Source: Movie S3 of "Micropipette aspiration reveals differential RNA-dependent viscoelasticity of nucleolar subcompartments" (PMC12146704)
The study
The authors isolate the nucleus (germinal vesicle) of stage V-VI oocytes into mineral oil, insert a glass micropipette and use small pressures to draw in or push out single nucleoli, to probe the material properties of the nucleolar subcompartments.

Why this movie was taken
It follows the outer compartment, the granular component (GC), after ejection from the pipette. An aspirated nucleolus, with no RNase treatment, is ejected with negative pressure while the pipette is rapidly pulled away, intended to leave a cylindrical plug of GC. Magenta is NPM1-RFP, marking the GC; green is FIB1-eGFP, marking the dense fibrillar component (DFC); low-FIB1 spots inside the DFC are the fibrillar centers. Confocal fluorescence is overlaid with DIC, which shows the pipette. Single panel. The clock is min:s, from -00:40 to 01:50, about 2 s per frame; time 0 is when the nucleolus leaves the pipette. Scale bar 5 µm according to the movie caption (the matching figure panel states 2 µm for its own bar).

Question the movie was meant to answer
What happens to the shape of the GC after it leaves the pipette, and over what time?

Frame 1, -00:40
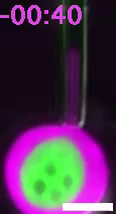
The nucleolus, the nucleus's ribosome factory, is a layered condensate of RNA and protein held together without a membrane. Ribosomal RNA is known to be transcribed at the surface of the fibrillar centers, bordering the DFC (PMC10630424), processed in the DFC, where fibrillarin (FIB1) modifies it, and then assembled into pre-ribosomal subunits in the GC, which is rich in NPM1. Frog oocytes amplify their rDNA and carry many large, free nucleoli, so a single one can be handled like this. In earlier work NPM1 phases behaved as viscous liquids and FIB1 phases were more viscous still (values compiled in PMC12289542). Releasing a stretched GC tests this: surface tension should round up a liquid against its viscosity, whereas an elastic material should spring back or keep its form.

Now, 40 s before release, the GC already sits deformed in the pipette, presumably drawn in by earlier suction. The NPM1 shell extends a tongue several times longer than wide up the bore, still continuous with the rounded body at the mouth. The DFC stays outside, with four fibrillar centers visible as low-FIB1 spots, so the outer phase has yielded while the core has not entered. The core's slight taper toward the mouth may reflect drag from GC drawn past it or its resting shape. The tongue's dimness probably reflects its thinness, the glass or focus, not less NPM1.

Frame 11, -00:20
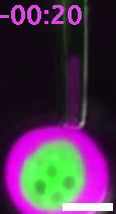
The GC is now flowing slowly back out of the pipette, so the net drive over this interval is outward. The NPM1 tongue keeps its width and its connection to the body, but its tip retreats about 0.6 µm toward the mouth (by the 5 µm bar), shortening it by under a tenth, and somewhat faster in the second half. Such a gradual creep, with no snap-back, fits a viscous liquid draining along the bore. The driver is uncertain: the applied pressure may already have been reversed, or surface tension may be pulling the thin tongue into the larger body.

The outer GC edge and the DFC shift together, by only 0.1-0.2 µm away from the mouth, so the whole nucleolus is edging back rather than the core alone. Its four fibrillar centers keep nearly the same arrangement. The core's taper eases slightly but does not vanish as the tongue retreats, so a mild, slowly relaxing deformation by the earlier GC flow and a tapered resting shape both remain possible. Free recovery of the GC has not yet been tested.

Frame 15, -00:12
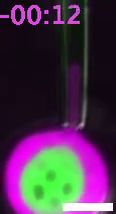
The GC is now being pushed out of the pipette faster, and the body is starting to separate from the mouth. The tip of the NPM1 tongue retreats by roughly 0.9 µm in 8 s, about four times its earlier average rate, while the tongue keeps its width. The rounded body also moves about half a micrometre away from the glass, leaving a short NPM1 neck bridging the gap.

This bears on the driver left open earlier: surface tension in the tongue should draw the body toward the mouth, so its retreat favours outward pressure as the main drive. About half of the tip's movement matches the body's displacement; the rest probably reflects GC draining into the body.

The DFC and its fibrillar centers travel with the body, with similar GC thickness ahead of them, so the nucleolus is displaced as a whole. The pattern of fibrillar centers also turns by perhaps two or three degrees, so the body may be rotating slightly as it leaves the mouth. Steady sliding under pressure does not by itself separate liquid from elastic behaviour; free recovery must do that.

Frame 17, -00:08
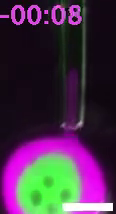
The GC is now leaving the pipette as a nearly intact plug, and ejection is speeding up. The NPM1 tongue's tip slides about 0.5 µm toward the mouth in 4 s while the body and core move about 0.6 µm away, mostly in the last 2 s. The tongue's total length, including its exposed part, therefore hardly changes. The drainage into the body inferred earlier has become negligible, and outward pressure is probably pushing the plug and body together, since the mouth has not yet been pulled back.

Freshly exposed GC forms a neck just under 1 µm long that keeps roughly the bore's width and meets the body at an angular shoulder. It has not visibly rounded or pinched within these few seconds, as expected if the GC is viscous enough to relax slowly, though elasticity could also hold this shape. The flank beside the neck has straightened, perhaps under tension from the attachment. The DFC and its fibrillar centers move along without rearranging.

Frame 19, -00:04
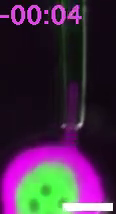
Ejection of the GC is still accelerating, and the plug is no longer simply being carried out with the body. The NPM1 tip slides about 1.3 µm toward the mouth in 4 s, roughly two-thirds of it in the last 2 s, while the body retreats only about 0.8 µm. The plug therefore shortens by about half a micrometre, so the earlier note's "negligible" drainage no longer holds. Some GC has probably drained into the body or widened the exposed neck, which looks slightly broader than the part in the glass. Outward pressure still seems the main drive, as the mouth has not moved.

The exposed neck, now about 1.6 µm long, stays continuous without pinching or beading and keeps its angular shoulder, as expected if viscosity slows surface-tension relaxation; elasticity is not excluded. The DFC and its visible fibrillar centers move with the body, suggesting little of this deformation reaches the core.

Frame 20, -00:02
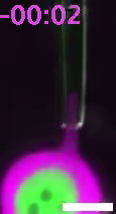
The GC plug is still being driven out under what is probably outward pressure, with more than a third of it now outside the glass. The NPM1 tip slides about 1 µm toward the stationary mouth in 2 s, slightly faster than in the preceding 2 s, while the body recedes about 0.6 µm. A faint particle in the nearby nucleoplasm stays put, so the nucleolus is being pushed through its surroundings rather than carried along with them. The plug again shortens by 0.3-0.5 µm, consistent with GC continuing to drain into the body or thicken the exposed neck.

The neck, now about 2.6 µm long, remains continuous and flares at its base, partly softening the angular shoulder noted earlier. Surface tension drawing viscous GC into that corner could do this, but so could pressure-driven flow or elastic tapering. The rest of the neck still holds a near-cylindrical form.

The DFC and its clearest fibrillar center move with the body, and GC thickness ahead of the core is nearly unchanged, so most of the deformation still lies in the plug. Free recovery has not begun.

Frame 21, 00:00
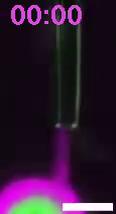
The GC plug has just left the pipette, leaving a free-standing cylinder still joined to the nucleolus. The NPM1 tip moves more than 3 µm in 2 s and now lies at the mouth, while the body recedes about 2.7 µm and shifts about 1 µm sideways. A faint particle in the nucleoplasm, still until now, moves roughly 2 µm the same way, so most of this jump is the nucleolus and its surroundings shifting together relative to the pipette. A relative withdrawal of the pipette, as the protocol intends, or a gush of fluid from it could do this; within the view the glass moves only slightly, and sideways.

The plug is still roughly 5 µm long, having shortened by about half a micrometre. It looks slightly wider than it was in the bore, which could mean GC is spreading once freed from the glass, though motion blur could add to this. The GC neither snaps back nor beads or pinches off, so any fast elastic recoil is at most partial. Slow viscous relaxation and retained elastic shape both remain possible, and free recovery starts here.

The DFC moves with the body, but most of the core has left view, so its fibrillar centers cannot be followed.

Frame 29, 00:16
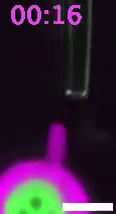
The freed GC plug is beginning to retract toward the nucleolus, but slowly and in two stages. Its NPM1-marked length, about 5 µm in the blurred moment of release, is about 4.4 µm at 2 s, hardly changes until 10 s, and falls to a little under 4 µm by 16 s, while it thickens by perhaps a tenth. During the pause the tip sits beside the glass rim, tipping slightly away from the pipette and then straightening, so contact may have held it. Shortening with widening is what surface tension would do to a viscous liquid, with GC spreading sideways and probably some draining into the body. A slow viscoelastic recovery could look similar this early.

The tip stays blunt and the base still meets the body at a clear angle, so relaxation takes far longer than ejection did. The plug's NPM1 signal more than doubles, far beyond what a tenth of thickening could give, so it mainly reflects less blur and better focus. The pipette withdraws only after 12 s, without a clear NPM1 strand, making later recovery the cleaner test.

The nucleolus follows the withdrawing pipette by about a micrometre, bringing the core back into view as a smooth, rounded DFC with fibrillar centers and no sign that the retracting plug deforms it.

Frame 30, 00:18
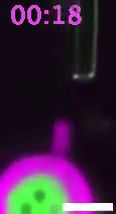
The freed GC plug stays a stubby cylinder on the nucleolus, and any further retraction in these 2 s is small. Allowing for whole-body motion, the NPM1 tip moves perhaps 0.3 µm closer to the base, leaving the plug about 3.5 µm long. That continues the slow shortening, but the softer, dimmer tip suggests blur or a focus shift, so I would not read a faster rate or a loss of GC into it. The width is unchanged within error and the base still meets the body at a clear angle. Viscous relaxation and slow viscoelastic recovery therefore remain unresolved.

The whole nucleolus moves about 0.8 µm, roughly along the path of the withdrawing pipette. With no clear NPM1 strand across the widening gap, the pull is probably carried by the surrounding nucleoplasm, and the clean test assumed earlier may include slight external drag. The DFC and its fibrillar centers move together without visible distortion.

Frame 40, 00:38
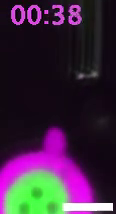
The GC plug is now clearly flowing back toward a rounder form. Its NPM1-marked length falls from about 3.5 to 2.5 µm over 20 s while its width grows by roughly a third, and the blunt tip becomes a dome. Smoothing of the most curved end, as the plug shortens and thickens, is what surface tension should do to a viscous liquid. Elastic recoil would not by itself favour a dome, so this strengthens the liquid reading, though a viscoelastic contribution remains possible.

The tip keeps approaching the core at about 0.05 µm/s, with no jump. If the plug is roughly circular in section, its volume is about conserved within a large error. Sideways spreading therefore seems to account for most of this shortening, with less drainage into the body than I suggested earlier. The base is broader but still meets the body at an angle, so merging lags behind rounding.

The DFC's outline and the spacing of its fibrillar centers hold steady; the third center's clearer appearance probably reflects focus.

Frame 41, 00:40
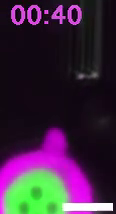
The GC plug keeps relaxing into the nucleolus, but 2 s is short compared with this process and the change is barely above measurement error. The NPM1 dome settles perhaps 0.1-0.2 µm closer to the core, compatible with the earlier rate of about 0.05 µm/s, so there is no sign of a jump or a stall.

The plug's base looks slightly broader than its tip, giving it a more tapered outline, though the angle with the body remains visible. If this persists, it would suggest that GC is beginning to fill the concave corner, where surface tension should draw a viscous liquid outward. That would be the first step in the merging that has lagged behind rounding.

The pipette is stationary and well separated, so ongoing withdrawal is not driving this relaxation. The DFC and its three visible fibrillar centers keep their arrangement, so the slow flow still appears confined to the GC.

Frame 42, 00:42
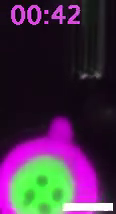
The GC plug hardly changes shape over these 2 s; the whole nucleolus is moving instead. It travels about 1.3 µm, mostly toward the level of the mouth, while the NPM1 dome stays within about 0.1-0.2 µm of its earlier distance from the core. That is compatible with retraction at 0.05 µm/s or slightly slower. A faint particle in the nucleoplasm moves by a similar amount and in the same direction, whereas the pipette shifts only slightly sideways, so the nucleoplasm is probably carrying the nucleolus along.

The plug neither bends nor stretches during this ride, so any external drag is too weak to deform the GC visibly over 2 s. The slightly broader base persists, lending modest support to GC filling the concave corner, although the angle with the body remains.

The DFC moves without distortion, and three fibrillar centers keep their spacing. A fourth becomes visible because more of the core has entered view, not because it has newly formed.

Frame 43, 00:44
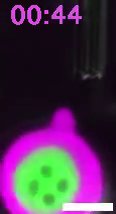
The GC plug shows no measurable relaxation in these 2 s, while the whole nucleolus keeps drifting about 1 µm toward the level of the mouth. The distance from the NPM1 dome to the DFC stays the same to within about 0.1 µm. That still allows the earlier average of 0.05 µm/s, so it shows neither a stall nor elastic recoil.

The plug trails the core sideways by perhaps 0.2 µm. Slight drag from the nucleoplasm could do this, but so could motion during image scanning, so I would not call it bending yet. The pipette rim barely moves and remains well separated, so nucleoplasmic flow is still the likely carrier.

The plug keeps its slightly broader base and visible shoulders, so GC has not made clear new progress in filling the concave corner. All four fibrillar centers move together with nearly unchanged spacing, the fourth now more fully in view, indicating that the DFC is carried along without rotating or deforming noticeably.

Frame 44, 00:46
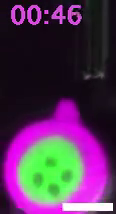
The GC plug is still relaxing, but too slowly for 2 s to show much; the main event is that the whole nucleolus drifts another micrometre or so toward the level of the mouth. The NPM1 dome ends less than 0.1 µm nearer the DFC, within error and compatible with 0.05 µm/s or slower. The plug's base looks marginally broader and the shoulder on the pipette side less angular. This modestly supports GC filling the concave corner, as surface tension would drive in a viscous liquid, though blur from the drift could soften the edge too.

The plug again trails the core sideways, by about 0.15 µm. A repeated lag is harder to blame on scanning alone, because steady drift would give a constant offset. The four fibrillar centers keep their spacing but may turn by a degree or two in the matching sense, so slight whole-nucleolus rotation is now more likely than plug bending. The DFC, now nearly all in view, stays smooth and rounded, off-centre within the GC.

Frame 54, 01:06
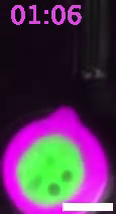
The GC plug is now merging into the nucleolus: the NPM1 cylinder has become a low, rounded cone. Its base spreads along the body, and the concave corner on the side away from the pipette has filled into a smooth curve, while the pipette side stays steeper. Surface tension drawing viscous GC into concave corners would do this, so the merging that lagged behind rounding is catching up. A viscoelastic contribution is not excluded, but lasting elastic memory of the cylinder looks unlikely.

The dome ends about 0.8-0.9 µm nearer the DFC. About half of this comes in one 2 s step just before 00:50, when two fibrillar centers fade and the pipette's image changes too, so a focus shift, not a burst of flow, probably accounts for much of it. The later approach is only about 0.02-0.03 µm/s, as expected when a lower protrusion with flatter curvature weakens the drive.

The nucleolus has largely stopped drifting, so relaxation does not depend on that motion. The two sharp fibrillar centers hold their positions, and the DFC shows no clear deformation.

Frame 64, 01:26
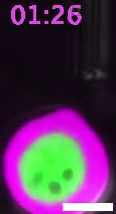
The GC plug is losing its separate identity and becoming a low, blunt peak on the nucleolus. The NPM1 tip ends about 0.4 µm nearer the DFC, or roughly 0.02 µm/s, while the peak just behind it broadens by about a third. The concave corner on the pipette side, which had lagged, fills to an almost straight slope. The two corners therefore merge at different times, perhaps because the plug leaned toward one side.

Steady, slowing flow that fills hollows and blunts the tip fits surface tension working against high GC viscosity. The residual peak does not yet demonstrate elastic memory, since flatter curvature drives flow more weakly. A slow viscoelastic part remains possible.

About half of the tip's approach comes from the core shifting some 0.2 µm toward it, mostly late. The GC flank shifts slightly too, so whole-nucleolus drift is likelier than core movement within the GC. The two sharp fibrillar centers keep their spacing; the weaker spots' changes probably reflect tilt or focus, and the DFC stays rounded.

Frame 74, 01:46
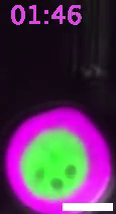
The GC has now almost reabsorbed the plug, leaving a broad, low bulge where the peak was. The NPM1 apex ends about 0.25 µm nearer the DFC and its fibrillar centers, an average of 0.01-0.015 µm/s, slower again than before. The pipette-side slope turns gently convex, while the last hollow on the other side fills to a nearly straight edge.

Recovery that slows as curvature evens out is what surface tension working against viscosity predicts. Most of the cylinder's form has been erased over roughly 100 s, so the GC behaves mainly as a viscous liquid on this timescale. The remaining asymmetry could be unfinished relaxation or a small slow viscoelastic part.

The core and both GC flanks shift together by about 0.4 µm, mostly gradually, supporting the whole-nucleolus drift inferred earlier. The DFC keeps its size, its fibrillar-center spacing and its off-centre place, so GC rounding neither visibly deforms nor recentres it.

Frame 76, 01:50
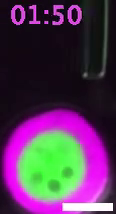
The GC ends the movie as an almost rounded shell around the DFC, with the former plug reduced to a low, asymmetric bulge. The NPM1 apex keeps its distance from the core within error, as expected at about 0.01 µm/s. The whole nucleolus, with GC edges and fibrillar centers together, shifts about 0.35 µm, nearly all in the last 2 s. The pipette sharpens then while the fibrillar centers stay equally sharp, and a faint particle in the nucleoplasm shifts the same way, so the pipette's movement through the nucleoplasm probably caused the shift; it is not recovery.

Overall, the freed plug shortened from 4.4-5 µm to 2.5 µm within roughly 38 s, then merged. From 18 s on, its height above the rounded body fell roughly exponentially, with a time constant near 50 s, to about a tenth of its early value at 110 s and with no clear plateau. That sequence favours a viscous liquid driven by surface tension. The rate reflects the ratio of tension to viscosity and the plug's size, not tension or viscosity alone, and a small viscoelastic part remains possible. The DFC stayed rounded throughout, but since it never entered the pipette, its own stiffness was hardly tested.

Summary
The nucleolus makes ribosomal subunits in nested, membrane-free condensates: fibrillar centers inside the DFC, surrounded by the NPM1-rich GC. Each layer's material properties govern how it flows and holds its form. At -00:40 a GC tongue occupied the pipette while the DFC stayed outside. The tongue crept toward the mouth, then was driven out with accelerating speed, probably by outward pressure. In the last 2 s the nucleolus and nearby nucleoplasm shifted together away from the mouth, leaving an attached cylinder about 5 µm long at 00:00. It did not visibly snap back or pinch off. It measured about 4.4 µm from 00:02 to 00:10, while its tip sat beside the rim. Once the pipette left it shortened and thickened to about 2.5 µm by 00:38, and its tip became a dome. Its base broadened by 00:46, a low cone remained at 01:06, and only a shallow bulge was left at 01:50. Surface tension working against high GC viscosity explains this sequence best. The DFC stayed rounded and its fibrillar centers largely kept their arrangement, so the flow was mostly confined to the GC. Lengths use the 5 µm bar; a 2 µm bar would scale them by 0.4. The nucleolus is about 11 µm across by the 5 µm bar, close to the one in the companion GC aspiration movie, which fits that bar.

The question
The GC does not keep its cylindrical shape. It rounds at the tip, shortens, widens and merges into the body, about half the length being lost by 38 s and most of the protrusion by 100-110 s. From 18 s its height above the body falls roughly exponentially, with a time constant near 50 s, to about a tenth at 110 s. The movie answers the question clearly for shape and approximate time; 00:00, 00:38, 00:46, 01:06 and 01:50 show it. It answers only partly for mechanism and completion. Curvature-smoothing recovery with no clear plateau favours a viscous liquid, but a bulge remains, and elastic stress could have relaxed during at least 40 s in the pipette. The plug stayed beside the rim until about 12 s, a focus shift near 00:50 exaggerates one step, and this is one nucleolus, apparently in one optical plane. In the companion movie of an ejected DFC, the core still protrudes after 10 min, so the GC recovers much faster, although geometry and size differ.

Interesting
1. Four fibrillar centers keep their mutual spacing within about 7% from -00:40 to 00:46, while their pattern turns by about 6°, mostly before release. The DFC may be stiff or very viscous, or simply shielded from stress. I am fairly confident of the spacing, not the cause; the turn is probably the whole nucleolus rotating. Aspirating the DFC directly while tracking the centers in three dimensions would test this.

2. The DFC tapers toward the mouth at -00:40 (about 1.17 times longer than wide) but is rounder by -00:12 and at 00:46 (about 1.1). Much of this change comes before release, while the same four centers stay in view, so the GC drawn into the pipette may have deformed the core slightly, with slow recovery. Confidence is low, because tilt or rotation could do this too. Volumetric imaging before, during and after aspiration would decide.

3. The concave corner away from the pipette fills before the pipette-side one, and the final bulge is asymmetric. The plug stood on the nucleolus's shoulder, so it met the sloping surface obliquely, making the corner away from the pipette the sharper one; surface tension should fill that first. Alternatively the GC may vary locally in viscosity. The asymmetry is clear; oblique geometry is the likelier guess. Repeated ejections at different angles, with NPM1 photobleaching on both sides, would separate these.

